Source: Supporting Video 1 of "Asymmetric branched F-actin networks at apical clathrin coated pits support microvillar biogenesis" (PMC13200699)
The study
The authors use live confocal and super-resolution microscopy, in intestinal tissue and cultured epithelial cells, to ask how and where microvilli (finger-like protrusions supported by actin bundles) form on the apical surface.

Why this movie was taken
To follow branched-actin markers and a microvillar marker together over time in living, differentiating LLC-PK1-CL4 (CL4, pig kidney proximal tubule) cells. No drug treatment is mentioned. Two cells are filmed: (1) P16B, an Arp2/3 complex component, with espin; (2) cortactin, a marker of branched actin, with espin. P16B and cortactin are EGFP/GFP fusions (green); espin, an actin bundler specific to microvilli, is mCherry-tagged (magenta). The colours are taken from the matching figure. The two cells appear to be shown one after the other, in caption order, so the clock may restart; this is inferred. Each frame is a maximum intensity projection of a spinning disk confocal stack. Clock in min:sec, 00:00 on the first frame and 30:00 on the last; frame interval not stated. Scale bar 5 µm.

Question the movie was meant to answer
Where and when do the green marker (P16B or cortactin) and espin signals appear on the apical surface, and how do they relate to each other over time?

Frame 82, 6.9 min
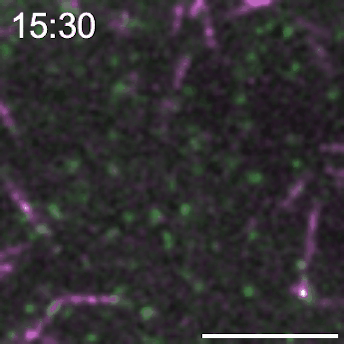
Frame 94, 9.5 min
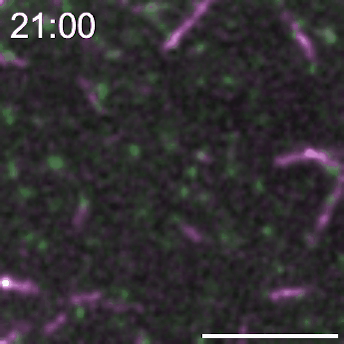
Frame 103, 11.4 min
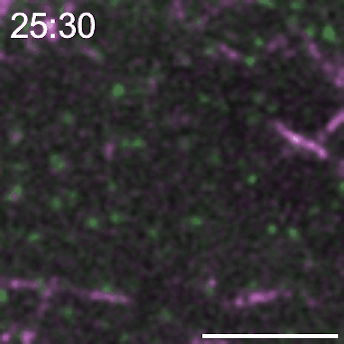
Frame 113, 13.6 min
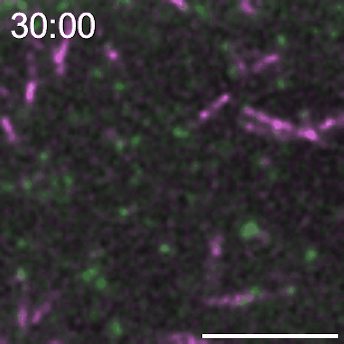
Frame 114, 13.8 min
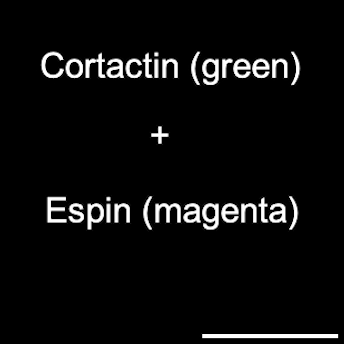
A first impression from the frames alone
A core that arises at the end of an existing bundle outlives the isolated newborn cores. Seen: the long bundle has a wavy, hooked lower end at 13:00. By 15:00-15:30 a P16B punctum lies in the gap between the shaft and a very bright espin spot that also carries P16B. The spot separates, loses P16B, becomes a rod of about 1.3 µm by 21:00, and a core is still there at 30:00. The two isolated P16B-first cores at 19:00-21:00 were gone by 23:30. Inference: the mother bundle may be cut or branched at its base, handing preassembled filaments or tip factors to a daughter, which gives it a better chance of survival. This is a second route distinct from seeding at a bare site. The comparison rests on very few cores.

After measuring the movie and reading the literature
New microvillus appears at an older one's end
In one kidney cell, one new microvillus core clearly appeared at the trailing end of a gliding older one and a rod remained there to the end of the movie, but across 29 tracked new cores being born beside another did not demonstrably improve survival, and what made the new core appear there is untested.

Microvilli are supported by actin bundles that espin cross-links. The source paper argues that they arise where Arp2/3, marked by P16B, has built branched actin. The first reader saw a core emerge at the end of a bundle and outlive isolated ones, and proposed that the parent was cut or branched and equipped its daughter.

What cannot be tested comes first: there is no 3D, membrane, clathrin or tip label, and no photoconversion, so a shared base and handed-over material are out of reach. The survival claim could be tested, and was not borne out.

The event is seen, once clearly and once partially, in one cell. A bundle of about 2 µm becomes a hooked 4 µm object by 14 min and separates at 14.5 min; a P16B punctum sits in the gap at 15.0-16.5 min. The compact bright piece becomes a rod, and a rod is present at 30 min, though it looks doubled late on. P16B on the spot itself is firm in one frame only. Two isolated cores born at 19 min vanish by about 23.5 min.

Espin argues against simple cutting of the original bundle: 27-33 units before lengthening, 55-57 together, then 28-35 in the mother and 20-31 in the daughter. The kymograph shows a stationary track peeling off a gliding one, and P16B puncta without espin stand nearby from 10.5 min. I infer a P16B-first core seeded in the wake of a passing bundle, at about 0.5. Against this, no early gap is resolved, the top end sped up while the tail stalled, and the P16B lay to the side. A bundle that elongated and then broke therefore stays possible (0.27), as does an upright neighbour tilting over (0.18), since the spot's espin is conserved as it lengthens.

Of 29 tracked births, 10 within 0.5 µm of another espin object lasted a median 5.25 min, against 4.0 for 19 others (p=0.058). Without the candidate p=0.13. A second cutoff gave p=0.0075, but was arbitrary, and two of five inspected near births were segmentation pieces. The two cortactin-cell regions inspected gave no clear counterpart.

The source text, legends and Fig S1 do not report this, and its analysis used de novo events; its main figures could not be opened. New microvilli from existing ones are already described: a cryo-ET study proposes division and credits live imaging by Gaeta et al. 2021, itself unavailable. What is added is P16B timing and an espin budget for one event.

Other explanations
1. Mother elongates, then severs or divides (0.27). For: espin total conserved at separation (55-57 before, 55-64 after), continuous espin until 13.5 min, stalled tail with faster top end, hooked end, P16B in the gap. Against: mother is not reduced below its starting espin, P16B stands beside the site before the break. It is not excluded.
2. Separate neighbour, upright, tilting into view, overlapping by chance (0.18). For: compact very bright spot turns into a rod at nearly constant espin; track 28 does the same. Against: explains brightness more than where the core came from. The projection discards z.
3. Display or segmentation artefact for the event itself (0.05): bleed and near-saturation spoil P16B on the spot, but not the gap punctum or the two separating espin objects.
4. For survival only: early espin peak rather than a neighbour predicts life; rho=0.46, p=0.012 overall, not significant after landmarking.

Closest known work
Nearest opened: PMC13559527 (passages), cryo-ET of mouse intestine; 27 of 490 microvilli branched, read as tip-to-base division; it states that Gaeta et al. 2021 saw live that new microvilli emerge from pre-existing protrusions, and cites Tilney and Cardell 1970. Same: new protrusions tied to old ones. Differs: static, no Arp2/3 marker, no timing. Left as new here: P16B timing and an espin budget for one event.
PMC8222192 (Gaeta et al. 2021, live imaging): probably the true precedent; not in the open collection; known only through checks and the source Methods.
PMC13200699 (source, opened): P16B-first de novo growth in the same cell type; bundle-end events not analysed.
PMC13622658 (passages): used only for the reference.

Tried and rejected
Simple severing of the original bundle: weakened, not excluded, by the budget before lengthening; end speeds speak partly for it. Proximity improves survival: p=0.058 at 0.5 µm, 0.0075 at a second arbitrary cutoff, then 0.13, 0.25 and 0.62 with successive exclusions; some near births are segmentation splits. Early espin as predictor: lost after landmarking. Similar split in the cortactin cell: none clear in two regions. Raw green on the spot: mostly bleed.

